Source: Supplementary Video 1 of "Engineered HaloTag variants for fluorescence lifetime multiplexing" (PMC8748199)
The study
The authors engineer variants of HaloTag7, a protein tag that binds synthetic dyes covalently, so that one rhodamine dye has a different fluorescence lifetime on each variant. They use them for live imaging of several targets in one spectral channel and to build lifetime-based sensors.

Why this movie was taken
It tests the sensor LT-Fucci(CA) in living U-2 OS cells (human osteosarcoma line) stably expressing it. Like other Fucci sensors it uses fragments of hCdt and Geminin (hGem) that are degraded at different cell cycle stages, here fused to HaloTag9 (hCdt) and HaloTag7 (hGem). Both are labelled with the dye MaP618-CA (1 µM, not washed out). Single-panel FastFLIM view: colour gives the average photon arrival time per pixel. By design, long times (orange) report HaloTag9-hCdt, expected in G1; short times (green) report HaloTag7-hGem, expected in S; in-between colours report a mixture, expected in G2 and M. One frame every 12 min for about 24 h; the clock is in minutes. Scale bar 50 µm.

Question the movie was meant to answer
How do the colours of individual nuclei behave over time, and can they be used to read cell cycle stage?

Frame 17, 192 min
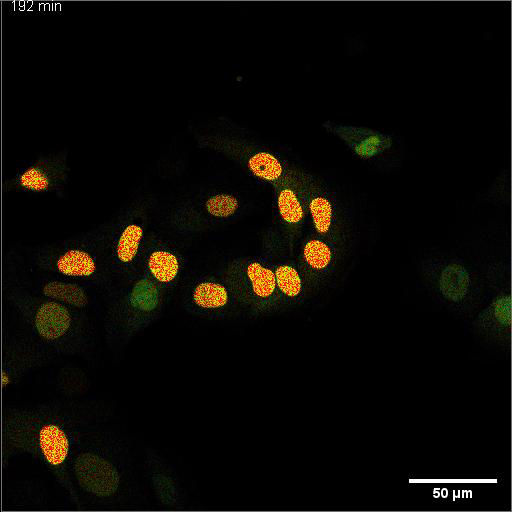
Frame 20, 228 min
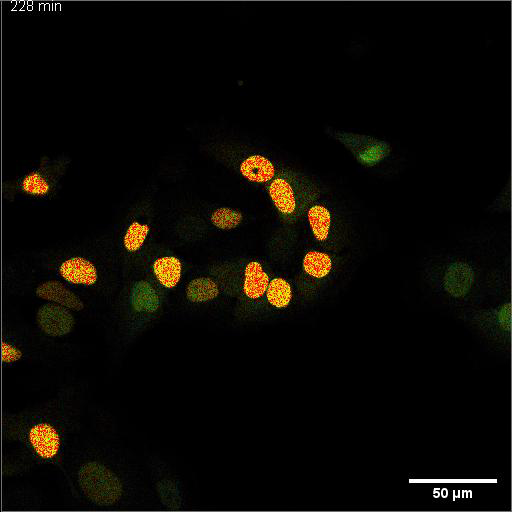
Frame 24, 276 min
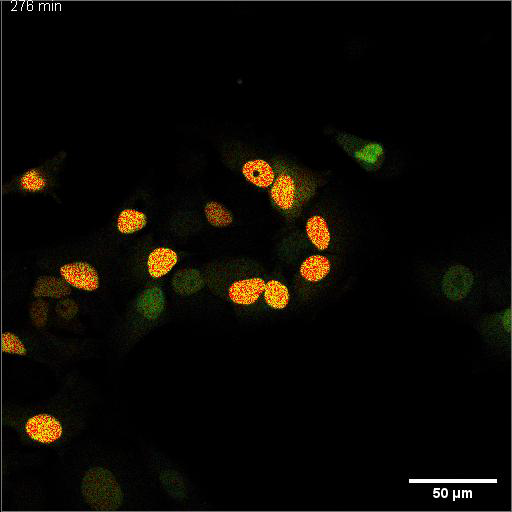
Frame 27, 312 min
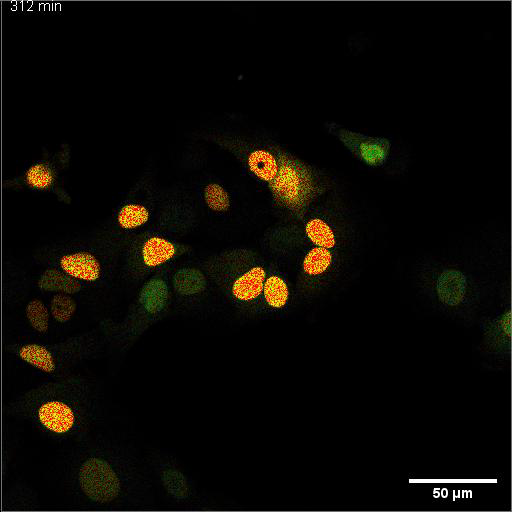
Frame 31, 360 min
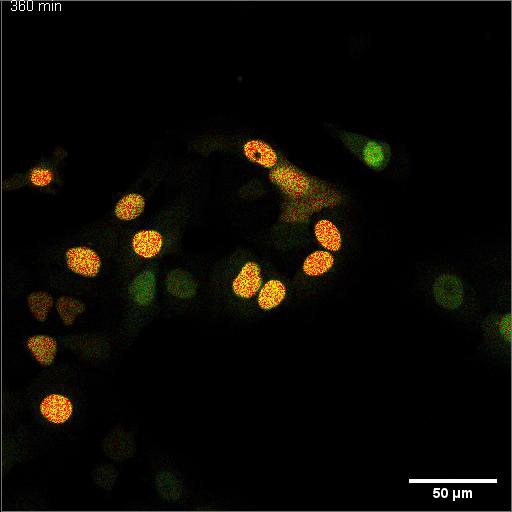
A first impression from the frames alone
Two leaky-nucleus cells keep hCdt for many hours while neighbours clear it, stay motile, then collapse. Seen: sensor builds up in the cytoplasm over hours (from about 190 and 410 min), the nuclear border fades near 312 and 612 min, and the whole cell then stays bright and long-lived until about 1272 min. It crawls and changes shape before collapsing. Nearly all compact hCdt-rich neighbours lose their long-lived signal in that time. Known: CRL4-Cdt2 needs PCNA loaded on replicating chromatin. Inference: loss of nuclear retention could place hCdt out of reach of its ligase, or these cells could be G1-arrested and already failing. Two cells following the same slow sequence to the same end suggests a shared route from retention failure to death, not a brief, repaired envelope rupture.

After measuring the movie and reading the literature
Leaky-nucleus cells stay G1-coloured for hours, then die
Two cancer cells in this movie, and a probable third in a second movie, hold their G1 marker spread through the whole cell for roughly half a day and then shrivel; the simplest reading is failing cells whose nuclear barrier was never restored, but the cause was not tested.

Most cells here begin with bright orange nuclei, the colour of the G1 marker hCdt. In 2 of about 12 the marker seeps into the cytoplasm, the nuclear border fades, and the cell changes shape and moves about while diffusely orange before shrinking to a bright remnant. The observation holds. In the top cell the nucleus-to-cytoplasm ratio falls from 5.5 to about 2 and border sharpness nearly halves by 312 min; in the left cell the main loss is at about 450-600 min. One compact neighbour measured the same way is unchanged. The diffuse state lasts about 16 h and 12 h. Focus, drift and repeated frames do not explain it. Video 2 holds 1 probable further case, diffuse from the start and collapsing after at least 15 h. None was seen in Video 3. So 3 of 3 diffuse orange cells died, but onset was seen in only 2.

Why hCdt persists is untested. There is no S-phase, NLS or caspase marker. The lifetime colour is a partial guide: a cell in S phase that kept hCdt should gain hGem and turn a mixed colour. The two cells read 3.58-3.66 and 3.63-3.70 ns, against 3.70-3.77 for G1 nuclei, 3.53 for a G2-like pair and 3.2 for S nuclei. This leans towards cells that did not progress through S phase. It does not settle it: the top cell lies below the G1 range, dips to 3.58, and overlaps a nucleus (3.62) about to turn green. Background overlap could give the same shift. The top cell's nuclear ratio also partly recovers at frame 34, and brightness within the cell bodies is never flat, so mixing may be incomplete.

Other observations weaken a leak-specific route. In Video 2, at least 2 compact nuclei look orange for many hours without leaking, and 1 compact orange nucleus fragments with no visible leak. Long hCdt retention and death therefore do not need leakage. Whether the leak causes death or merely accompanies a failing cell, and whether envelope or pores fail, cannot be told.

In the passages, figures and S37 page examined, the paper does not mention these cells; Fig. S38 was read by legend only. The nearest precedent is lamin B2-deficient neurons, whose ruptures were never repaired and which always died; poor rupture repair is also linked to apoptosis in glioblastoma, and leakiness before death is reviewed. What remains is a Cdt1 reporter followed through such a leak in an untreated cancer line: a modest new case. Practical caution: diffuse orange here marks a dying cell, not a healthy G1 cell.

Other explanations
1. hCdt escapes CRL4-Cdt2 through delocalisation while the cell enters S. For: other cells lose hCdt in the same hours; the ligase acts on PCNA-docked Cdt1; A's colour shift of 0.05-0.15 ns allows some hGem. Against: no clear, sustained move to the G2-like colour, and the diffuse signal covers the nuclear area. Untested: PCNA/EdU. About 12%.
2. Slow apoptosis or phototoxicity as the sole cause, leak as symptom. For: leakiness before and after caspase activation is published; repeated imaging. Against: 12-16 h of shape change and movement is long. Untested: light dose, caspase. About 18%; it overlaps with the best explanation.
3. Mitosis or failed mitosis. Against: no rounding at the leak, orange not mixed colour. About 2%.
4. Focus, overlap, bleaching, display scaling. Against: sharp neighbours and stable control in the same frames. For: saturation, and overlap with a neighbour in cell A, do affect the numbers. About 3%.
5. Sensor spilling into cytoplasm from high expression. For: faint cytoplasm is visible in many healthy cells. Against: borders disappear only in these cells. About 3%.

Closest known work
Nearest: PMC7529418 (opened), a review of lamin-deficient neurons. Lamin B2 knockout neurons had membrane ruptures, seen with NLS-GFP, that were never repaired (mean about 39 h) and the cells invariably died. Same: long unrepaired leak, then death. Differs: neurons, knockout, no cell-cycle reporter.
PMC10329659 (opened): FUCCI glioblastoma cells with hCDT1(1-100) and hGEM(1-110); inefficient rupture repair linked to apoptosis, G1 more resistant. Differs: induced stress and immunostaining in the passages read; no hCdt persistence in a leaky cell there.
PMC7184752 (opened): nuclear leakiness in apoptosis, including before caspases.
PMC13761373 (opened): repeated ruptures at nuclear blebs.
PMC6312923 (opened): Cdt1 degradation on chromatin PCNA.
PMC8928808 (opened): no match for Fucci or Cdt1.
Left as new: only that a Cdt1 reporter is followed through such a leak to death in an untreated cancer line; not found in the searches made.

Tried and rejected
Automatic tracking of the Video 2 cell merged it with neighbours and its lifetime masks included neighbours in some frames, so its colour and amount are not quantified. Integrated intensity as hCdt amount was rejected because of saturation. The far-left orange cell shrinks and dims in place and was not counted as a third case. Video 3 diffuse green cells are pre-mitotic. PMC8928808 gave no Fucci or Cdt1 match.

